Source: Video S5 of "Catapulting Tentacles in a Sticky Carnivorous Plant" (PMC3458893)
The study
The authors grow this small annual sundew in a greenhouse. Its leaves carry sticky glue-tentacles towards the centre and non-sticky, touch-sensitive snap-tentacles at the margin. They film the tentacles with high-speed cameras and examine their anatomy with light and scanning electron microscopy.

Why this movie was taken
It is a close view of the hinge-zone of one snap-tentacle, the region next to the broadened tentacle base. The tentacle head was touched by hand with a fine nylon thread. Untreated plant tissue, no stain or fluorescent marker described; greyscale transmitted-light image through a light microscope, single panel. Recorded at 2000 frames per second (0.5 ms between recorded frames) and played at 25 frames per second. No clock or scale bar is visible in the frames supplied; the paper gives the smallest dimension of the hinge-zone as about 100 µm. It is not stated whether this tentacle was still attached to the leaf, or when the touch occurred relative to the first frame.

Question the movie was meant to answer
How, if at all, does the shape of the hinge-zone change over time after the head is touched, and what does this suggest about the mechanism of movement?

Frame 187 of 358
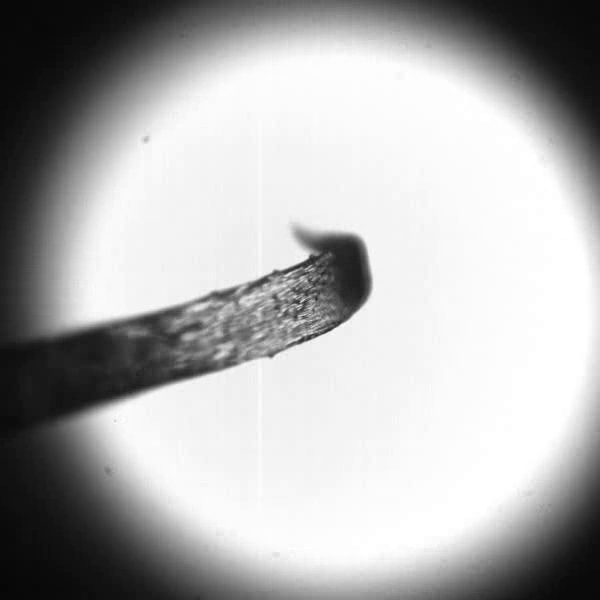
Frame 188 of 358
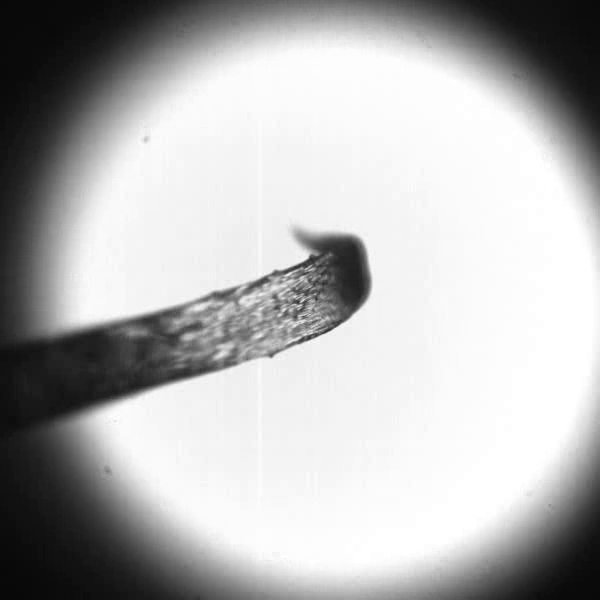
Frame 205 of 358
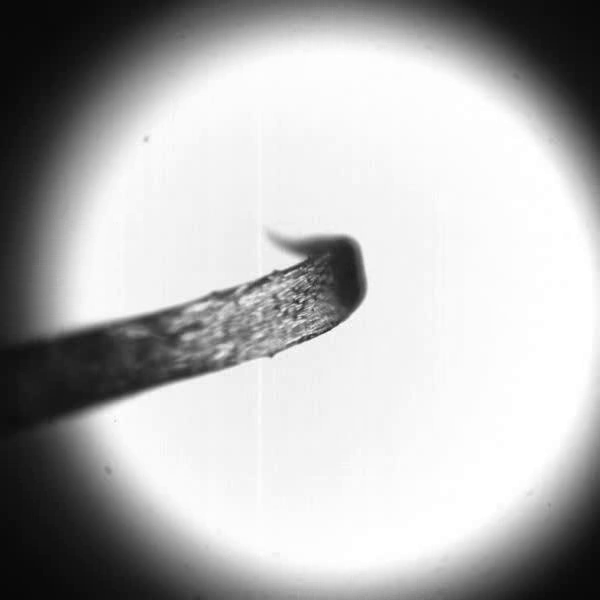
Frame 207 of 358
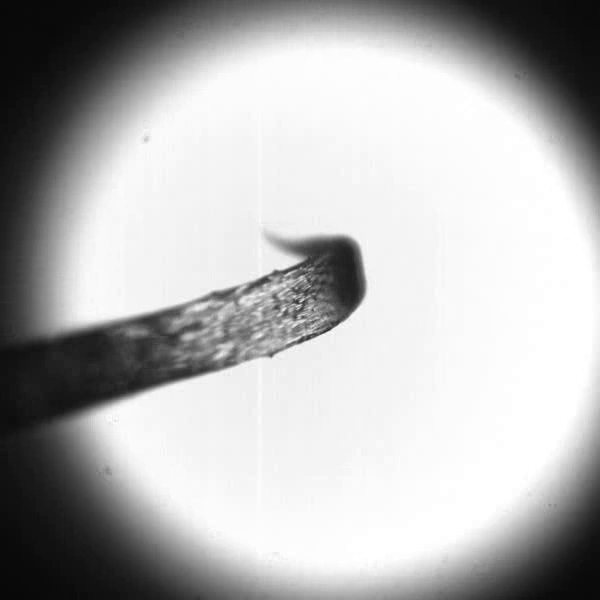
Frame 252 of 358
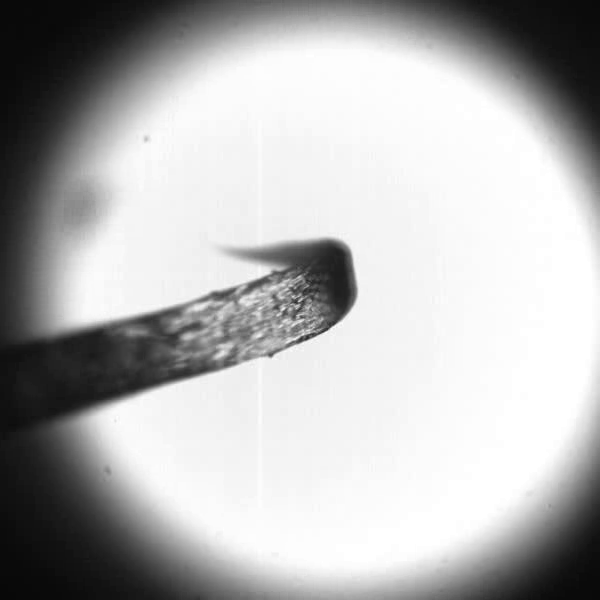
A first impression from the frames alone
Long wall lines break up into short, wavy and partly banded marks, possibly local cell buckling. Seen: at rest the tissue carries fine, long lines running along the stalk. From about frame 154 the tissue beside the fold shows short dark specks, and in about frames 205-255 some lie in repeated rows near the fold edge. Inference: walls of the compressed face may be wrinkling at a regular spacing as cells shorten. The hinge as a whole could then bend smoothly while single cells buckle. If the wrinkles were permanent, they could limit the tentacle to one stroke; the movie does not test this. Tilt, slight defocus, overlap with the arm and image encoding also alter the texture.

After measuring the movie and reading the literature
Sundew hinge cells lose straight lines while bending
In one filmed sundew snap-tentacle, fine straight lines in the hinge gradually gave way to coarser irregular dark marks as it bent, which fits the cell buckling its discoverers already inferred but could also come from the hinge tilting out of focus.

The missing test comes first: no movie shows an unfired hinge tilted to the same angle or taken through focus, so the cause of this texture change cannot be settled. It is also one tentacle in one movie.

The snap-tentacle of Drosera glanduligera bends at a flat, translucent hinge whose focused face carries fine lines along the stalk. The first reader saw these break into short, partly banded marks from about frame 154 and suggested cell buckling.

The loss of straight lines is real. Near the fold the ratio of along-stalk to across-stalk brightness change rose from 0.186 to 0.445 and line coherence fell from 0.70 to 0.47 by frames 200-210. Squeezing the early image by the measured motion does not reproduce this: along-stalk energy was above the prediction in 18 of 20 near-fold tiles at frame 206, and the ratio in 13 of 20. But 12 of 16 base tiles also exceeded it, by less, and only 3 of 8 tiles nearest the fold did.

Three details need correcting. The change is gradual, 10% by frame 58 and 90% by frame 153. The marks are mostly not new: 9 of 11 lie where the tissue was already dark at frame 2. And no regular banding was found, though the test detects faint artificial bands.

Two explanations stay close. Buckling of shortening cells (about 45%) fits the doubled along-stalk energy and the crumpled cells in the authors' SEM. Tilt and defocus (about 40%) fits the loss of fine detail, which drops near the fold on the same schedule while the base stays sharp. Matching that blur explains about a third of the excess ratio, 0.32 against 0.47 observed, and would lower along-stalk energy rather than raise it. A different cell layer coming into focus is not excluded. Shadowing is less likely, since little dimming had occurred by frame 152. The film does not show which face is focused or whether the hinge can reopen, so permanence and the one-stroke idea are untested.

S4 and S2 do not resolve hinge cells.

The idea is already in the source paper. It attributes the single stroke to possible epidermal fracture, presumably from local cell buckling, with SEM in Fig. 2A. A later paper calls the motion tissue destructive and irreversible. Figs 1, 3 and S1 do not show hinge cells. What remains new is only the gradual timing of a texture change in one live hinge, with its cause open. Interest is low.

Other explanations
1. Tilt and defocus of a several-cell-thick translucent ribbon, including another layer coming into focus (about 40% as the main cause). FOR: near-fold fine/coarse contrast falls 0.61 to 0.44 while the base stays constant; bending is out of plane; several cell layers in Fig. 2B. AGAINST: blur alone explains about a third of the excess and lowers along-stalk energy. A shift of layers or focal plane is not excluded.
2. Shadow or oblique light from the folding arm (about 10%). FOR: base tiles drift too. AGAINST: the -30..-10 px patch had dimmed only 152 to 148 grey levels by frame 152, when its ratio had risen 0.17 to 0.40.
3. Encoding or noise (under 5%). Smooth trend over hundreds of frames; window SD 0.3-0.8 against a rise of about 7.
4. Uniform squeeze or foreshortening alone (under 5%): predicts 0.25 at frame 206 against 0.47.

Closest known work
Nearest: PMC3458893 (source, opened): same species, hinge, buckling idea and one-shot explanation, from SEM after bending. Left as new: only the gradual time course of a texture change in one live hinge, cause unresolved. PMC9740574 (passages opened): calls the motion highly tissue destructive and irreversible at the hinge zones, citing earlier work; no live hinge imaging in the passages read. PMC6093493 (passages opened): transverse wall wrinkling by buckling after stress release in growing organs, not a fast movement. PMC9353449 and PMC4902084 (search abstracts only): snap-buckling of whole Venus flytrap lobes, a different scale.

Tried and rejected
Rotate-and-project band score: favoured steep angles in nearly all frames including controls in time, a geometric bias; replaced by the shuffle null. In that null the base patch is 'significant' even at frame 3, with no period: static anatomy. Edge-papilla tracking failed and is not used. Flow correlation with the first frame falls to 0.36 or below near the fold by frame 350, so late strains are uncertain. S4 as replicate: resolution too low. My first claim that rising contrast argues against defocus is withdrawn: fine detail does fade.

